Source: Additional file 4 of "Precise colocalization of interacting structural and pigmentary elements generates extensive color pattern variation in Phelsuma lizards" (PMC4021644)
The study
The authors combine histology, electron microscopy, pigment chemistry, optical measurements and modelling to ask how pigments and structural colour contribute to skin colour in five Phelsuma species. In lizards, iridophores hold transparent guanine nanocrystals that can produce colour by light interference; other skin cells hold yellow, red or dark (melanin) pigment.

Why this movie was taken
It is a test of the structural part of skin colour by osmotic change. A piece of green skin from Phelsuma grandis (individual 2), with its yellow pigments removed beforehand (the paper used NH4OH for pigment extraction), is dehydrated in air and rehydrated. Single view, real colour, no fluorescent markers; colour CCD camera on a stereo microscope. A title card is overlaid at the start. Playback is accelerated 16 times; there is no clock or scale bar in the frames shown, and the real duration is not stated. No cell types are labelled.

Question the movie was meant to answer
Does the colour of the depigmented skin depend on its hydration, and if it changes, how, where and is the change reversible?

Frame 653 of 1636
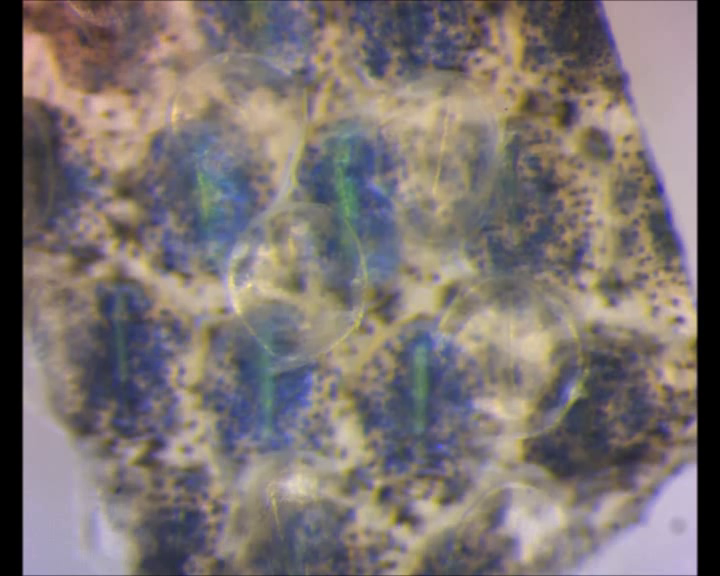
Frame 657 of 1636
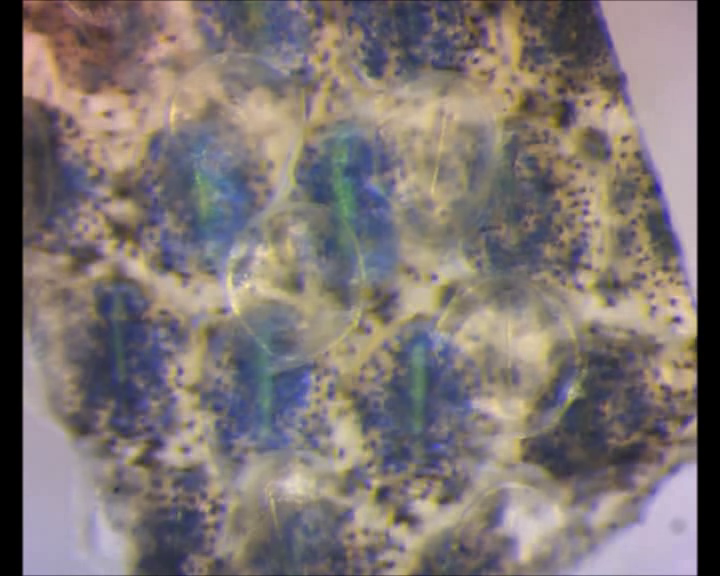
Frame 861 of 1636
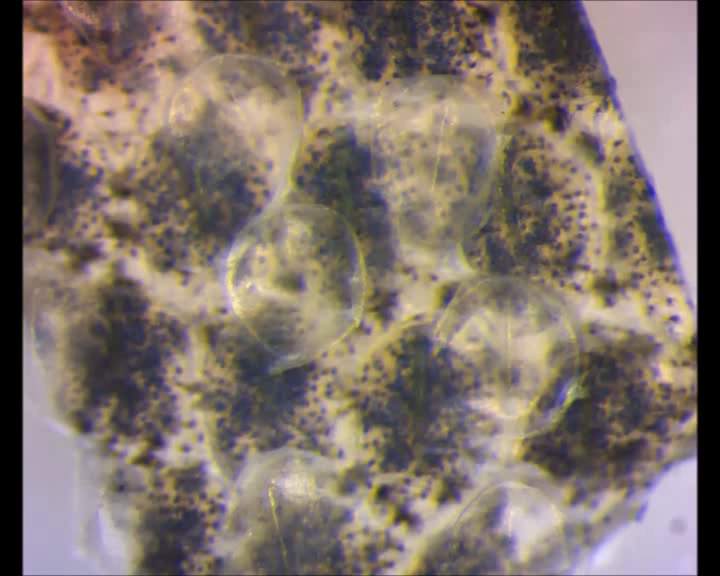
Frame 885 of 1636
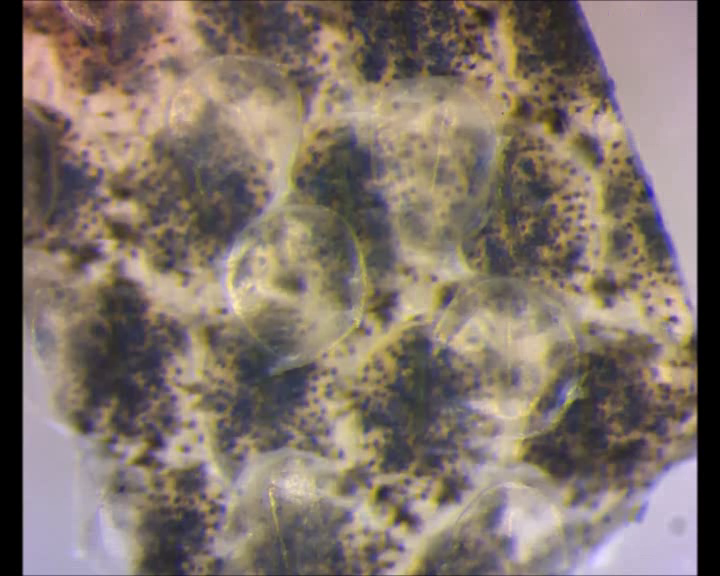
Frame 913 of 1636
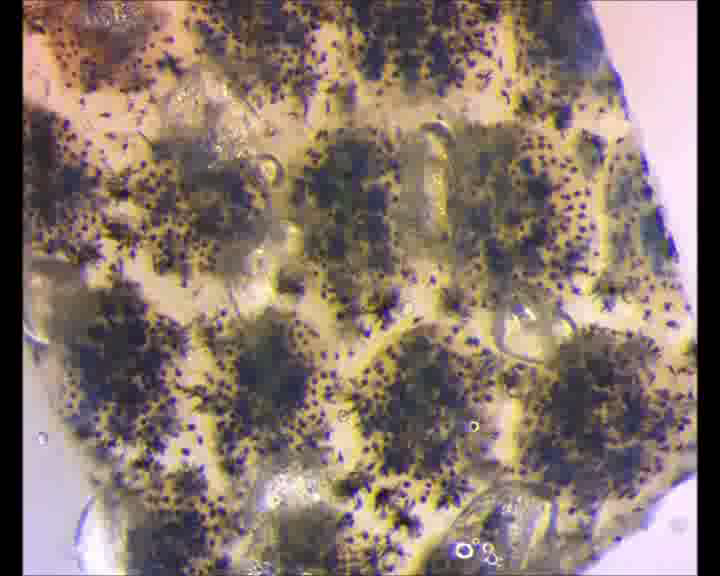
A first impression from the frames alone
Green midlines fade on drying without turning blue, while flanks go through blue to dark. Seen: as the flanks turn blue and then dark, a narrow green line stays along each interior scale. From about 653 to 861 this line mostly dims in place, still greenish, with no clear blue phase. On rewetting, faint green lines reappear in nearly the same places while the flanks are dark or blue. Known: evenly closing the gaps of a simple multilayer should move green through blue before it leaves the visible range. Inference: the crest may hold a second reflector population that loses reflectivity through tilt, disorder or index change rather than shifting its band. It could also be a mosaic in which single cells switch off one by one. A single shifting multilayer does not explain both zones.

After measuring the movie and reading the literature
Green scale midlines dim instead of turning blue
In all five scales measured in one drying piece of gecko skin, a thin line along the middle stayed greenish and dimmed while the sides turned blue and then dark, and the movie cannot show why.

Depigmented green skin of Phelsuma grandis owes its colour to stacked guanine crystals. If water leaves the gaps, a contracting stack should turn blue and then ultraviolet. The first reader noticed midlines that seem to disobey.

The decisive tests, spectra and crystal spacing at crest and flank, cannot be run on this movie. Cause is therefore untested.

What is seen: in 5 of 5 interior scales measured, from one skin piece, a narrow green line dims while flanks turn blue and dark. With green excess down to 30%, midline blue/green is 0.74-1.06, against 2.09-4.16 at ten flank positions. Two of the five lines do shift partway, so hue is not fixed.

Could the midline simply lag and be blurred? I first preferred that. A simulation using each scale's own flank course, delayed and blurred, predicts 1.69-3.55, so it fails in 5 of 5 within the shapes tried. A generous fixed filter does not close the gap. This supports the first reader's point that one common shifting response does not explain both zones. It does not establish a second reflector population.

Rewetting speaks partly against a purely fading population. Total midline light is blue-rich at first and later greener in 5 of 5, and bluer than on drying at matched green excess of 35 counts. But haze could do this: the line stands out with more blue than green clearly in only 1 of 5 at frame 994, the comparison reverses in one scale at 50 counts, flanks also differ between legs, and a pale patch turned bluer. Water cover and exposure changed. I treat the asymmetry as a lead.

The line is anatomical: it follows scale axes in two orientations, and one clear pressed scale in the pressure movie keeps a green line. The paper's Fig. 2e shows a pale midline band through drying and Fig. 2b an olive streak before and after extraction, without comment in the passages read.

My best explanation, about 40%, is that crest iridophores lose index contrast, order or alignment before their gaps close. Index rise alone fades without bluing in my model, but its ratios are lower than those measured. An optical midline structure over a shifting reflector, or a cell mosaic, remains possible.

The authors already offer both loss of interference and a shift below 390 nm; chameleon work shows shifting and non-shifting iridophores in stacked layers. What is left as new is the crest/flank difference measured in five scales: modest, but worth a spectrometer.

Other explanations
1. Crest geometry and an olive or scattering midline structure over a shifting reflector, about 30%. For: olive streak before and after pigment extraction in individual 3 (Fig. 2b); pale band in dry skin (Fig. 2e); in F the dry midline is greener (67,76,63) than its left flank (74,77,71). Against: lag, blur and a fixed filter together did not reach the measured ratios (a check and arithmetic on); a dry-state change in such a structure is untested.
2. Mosaic of cells at different stages, about 15%. For: ratios near 1; cell orientation varies (Additional file 5). Against: cells are not resolved at the soft line, so untested.
3. Separate population that only fades, with no shift in either direction, about 10%. For: drying in E, F, D. Against: partial shift in A and B; total midline light blue-rich on rewetting in 5 of 5, although haze may contribute.
4. One common shifting multilayer with only lag and blur, under 5%: failed simulation in 5 of 5.
5. Glare or lamp image, under 5%: the line follows scale axes in two orientations.

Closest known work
PMC4021644 (source, opened): the nearest; same experiment, green to blue to transparent, midline band pictured but not analysed in the passages read. PMC4366488 (chameleon, opened in part): single S-iridophores shift gradually across the visible under hypertonic solution while deeper D-iridophores do not change visible colour; two responses, but in stacked layers, not crest and flank. PMC4223918 (disordered multilayers, passages opened): oblique incidence shifts reflectance to shorter wavelength; no drying. PMC11161791 (zebrafish, crystal tilt) and PMC5423961 (tokay histology): abstracts only. Left as new: the measured crest/flank colour courses in 5 scales, and a possible drying/rewetting asymmetry.

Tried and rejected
My first preferred account, a green strip narrowing below resolution so that blur hides its blue stage: rejected by simulation in 5 of 5 scales, within the two delay shapes tried. My assumption that the rewetted line starts broad: not supported, since excess-green width at frame 994 is 7-10 px in 4 of 5 scales and 15 px in D. Fixed filter alone: insufficient even with a generous factor. Glare: rejected. A claim that flanks retrace the same path: withdrawn, as 4 of 5 differ at 15 counts. Flank-blur subtraction of 30-50% kept the rewetting difference at 35 counts in 5 of 5, but at 50 counts with 30% it reverses in D (0.88/0.83). The optical model uses idealised camera bands and is only directional. Six literature searches found no crest/flank drying report. Whole-image drift was not computed (memory error).

